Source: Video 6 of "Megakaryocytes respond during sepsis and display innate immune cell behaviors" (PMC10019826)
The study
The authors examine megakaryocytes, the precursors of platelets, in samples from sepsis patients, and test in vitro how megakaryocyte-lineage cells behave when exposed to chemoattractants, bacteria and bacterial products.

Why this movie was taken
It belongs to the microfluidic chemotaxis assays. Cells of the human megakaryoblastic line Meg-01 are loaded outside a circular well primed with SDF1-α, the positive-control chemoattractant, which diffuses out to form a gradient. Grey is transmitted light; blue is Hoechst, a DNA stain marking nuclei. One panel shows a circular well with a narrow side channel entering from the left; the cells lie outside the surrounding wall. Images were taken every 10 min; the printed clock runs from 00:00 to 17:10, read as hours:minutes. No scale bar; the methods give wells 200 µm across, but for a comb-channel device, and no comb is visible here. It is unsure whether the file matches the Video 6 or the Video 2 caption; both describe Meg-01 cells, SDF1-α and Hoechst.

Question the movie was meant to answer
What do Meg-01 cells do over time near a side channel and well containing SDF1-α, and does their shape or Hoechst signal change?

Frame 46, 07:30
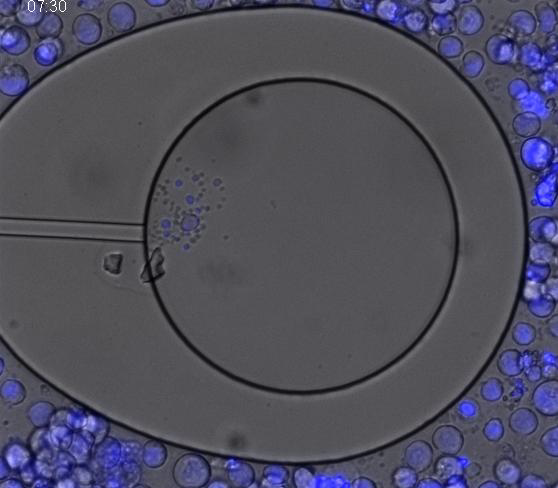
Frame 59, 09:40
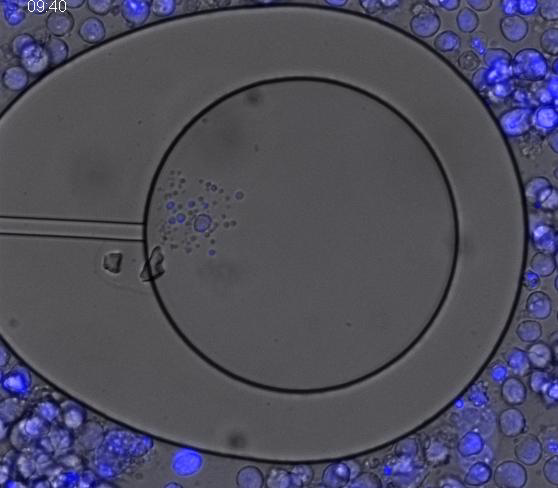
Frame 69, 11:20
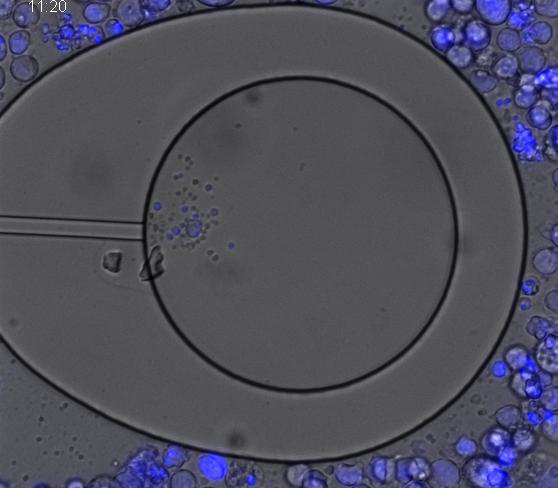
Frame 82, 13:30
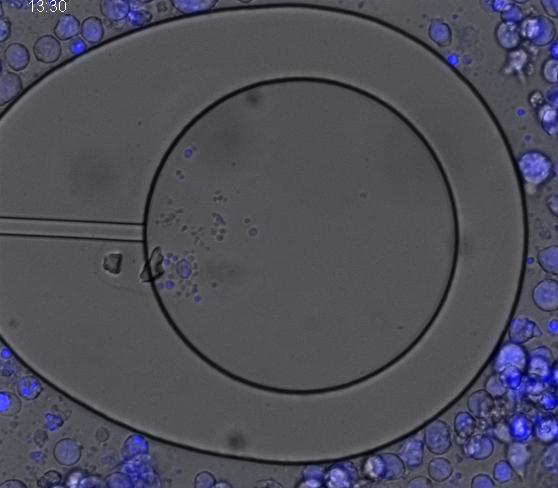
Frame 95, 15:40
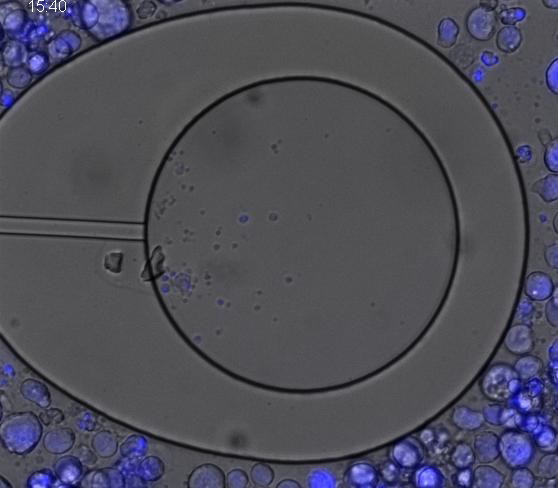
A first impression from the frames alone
Spaced ring of small vesicles stays around a central DNA-bearing body and moves with it, as if held by invisible strings. Seen: the cell cluster loosens into separate round vesicles that do not touch the central stained body, yet many keep station around it. From about 12:00 the ring travels along the inner wall with that body, and part of it remains at 17:10, while other vesicles leave one at a time. Their spread almost stalls from 07:30 to 09:40 and later resumes. Known: apoptotic cells can make beaded membrane protrusions, and megakaryocytes make beaded proplatelets. Inference: thin strands below resolution could hold a beads-on-a-string array whose links break one by one. Sticky DNA, floor adhesion or a shared slow flow are alternatives. A tethered, spaced array differs from ordinary scattered apoptotic bodies and leaves both apoptosis and platelet-like budding open.

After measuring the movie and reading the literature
Dying cell's fragments stay around its core
In one megakaryocyte-like cell that fell apart, a shell of about a dozen fragments stayed around its largest DNA-stained remnant for about five hours and then thinned; a sharper follow-on movie suggests they rest against its surface, though nothing was tested about what holds them there.

What holds these fragments together was not tested: there is no membrane label, death marker or DNase treatment. The first reader's co-motion test was inconclusive here, and the distance-ceiling test was not possible because single vesicles could not be followed. Everything below concerns one remnant of one cell.

A Meg-01 cell in a well with SDF1-alpha broke up between about 05:00 and 07:00 into many round bodies around one large Hoechst-positive remnant. The first reader saw a spaced ring, travelling with the remnant as if on strings. A retained shell is there; strings are not supported.

After drift removal, 9 to 16 particles stayed within a narrow shell from 07:30 to 13:00, thinning to 5 at the end, while the remnant moved about 63 pixels along the wall. Shell particles took median steps of 5.8 pixels per ten minutes, against 10.2 for distant ones. Independent walkers would leave 12 to 24% after four hours; the count went from 16 to 14. These are counts, so exchange with the cloud could contribute. At the end the shell is no fuller than the most crowded control position. The stall in spreading lasts until about 12:30, not 09:40.

The gap between vesicles and remnant is one to two pixels, about a halo-width. Video_2.avi, a sharper and later recording of the same remnant, shows satellites abutting a granular ghost with a thin-walled bulge. For about ten frames spots, vesicles and bulge turn together by eye. Interior and ring rotations differ by a median of 6 degrees, against 19.5 for shuffled pairs. But the correlation is low (0.26, and 0.06 at six frames), and the ring zone includes part of the remnant's own edge. This favours attachment without proving it, and extending it to the earlier movie is inference. Satellites also change places earlier.

Free fragments form pairs and short chains, so general stickiness, short necks and beaded remnants all remain possible. One other dying cell, in Video_5.avi, left a loose cluster beside a stained body, not a ring around it.

The supplement already describes apoptosis with partly DNA-positive platelet-like particles, under the Video 2 caption. The nearest paper opened describes beaded protrusions in apoptotic monocytes, without nuclear DNA in the beads; ballooning after blebbing is also known. What remains is one descriptive case of apparently adherent fragments around a swelling remnant, probably ordinary apoptotic disassembly followed by secondary necrosis.

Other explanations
1. Sub-resolution strings (beaded apoptopodia or proplatelet-like strands) holding spaced vesicles: about 12%. For: gradual release; short bead chains among free fragments in Video 2 (frames 8, 59-62); reshuffling within a limited distance. Against: narrow shell about one halo-width from the rim, contact at higher resolution, no strand seen between ring and body. 
2. Sticky DNA/chromatin or a protein gel as the main glue: about 10%. For: free doublets and triplets also travel together. Against: no diffuse Hoechst halo seen, but thin DNA might be invisible. Only DNase would test it. 
3. Crowding of a slowly dispersing cloud, or floor adhesion: about 5%. For: exchange was not modelled; late counts match the densest control. Against: the shell follows the body about 63 px and ring steps are half those of far particles, although crowding itself shortens nearest-match steps. 
4. Shared slow flow or stage drift: about 2%. Against: drift removed; ring and far steps differ. 
5. Live platelet-like budding: about 1%. Against: the whole cell breaks up, several fragments carry DNA and the remnant becomes a ghost.

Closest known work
Nearest, opened (passages): PMC4490561, beaded apoptopodia in apoptotic monocytes. Same: apoptotic bodies physically linked to a dying parent. Different: visible strings, and nuclear material excluded from beads, while several fragments here carry Hoechst. Opened (passages): PMC5216131, GSDME/DFNA5 drives membrane ballooning after blebbing. Same: fragmentation or blebbing then a swollen clear membrane. Different: macrophages and 293T cells; no retained satellites in the passages read. Opened (passages): PMC12401683, NINJ1 and membrane rupture after apoptotic-body formation; same order of events, other cells. PMC6288192: opened, keywords gave no match. PMC10728061 (Meg-01 platelet-like particles) and PMC4397066 (megakaryocyte apoptosis and proplatelets): abstract openings only. Left as new: one time-lapse case, in a megakaryoblast line, of fragments staying around a remnant for hours while it moves and swells.

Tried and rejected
Two automated body tracks jumped to neighbouring bright vesicles after about frame 73; replaced by a guided track with its position plotted on every frame, still with 2-3 px jitter. Late control counts from a check share the poor track. Nearest-neighbour co-motion was inconclusive. Video 5 particle counts were dominated by background detections (230-269), and the densest point often missed the cluster; not used. Search for clumping of apoptotic bodies gave nothing closer. Not run: rotation of satellites alone with the remnant outline masked; single-vesicle distance-ceiling and release test; null with exchange from the cloud. Cannot be run on these files: membrane, tubulin or actin labels, DNase, caspase or pannexin inhibition.

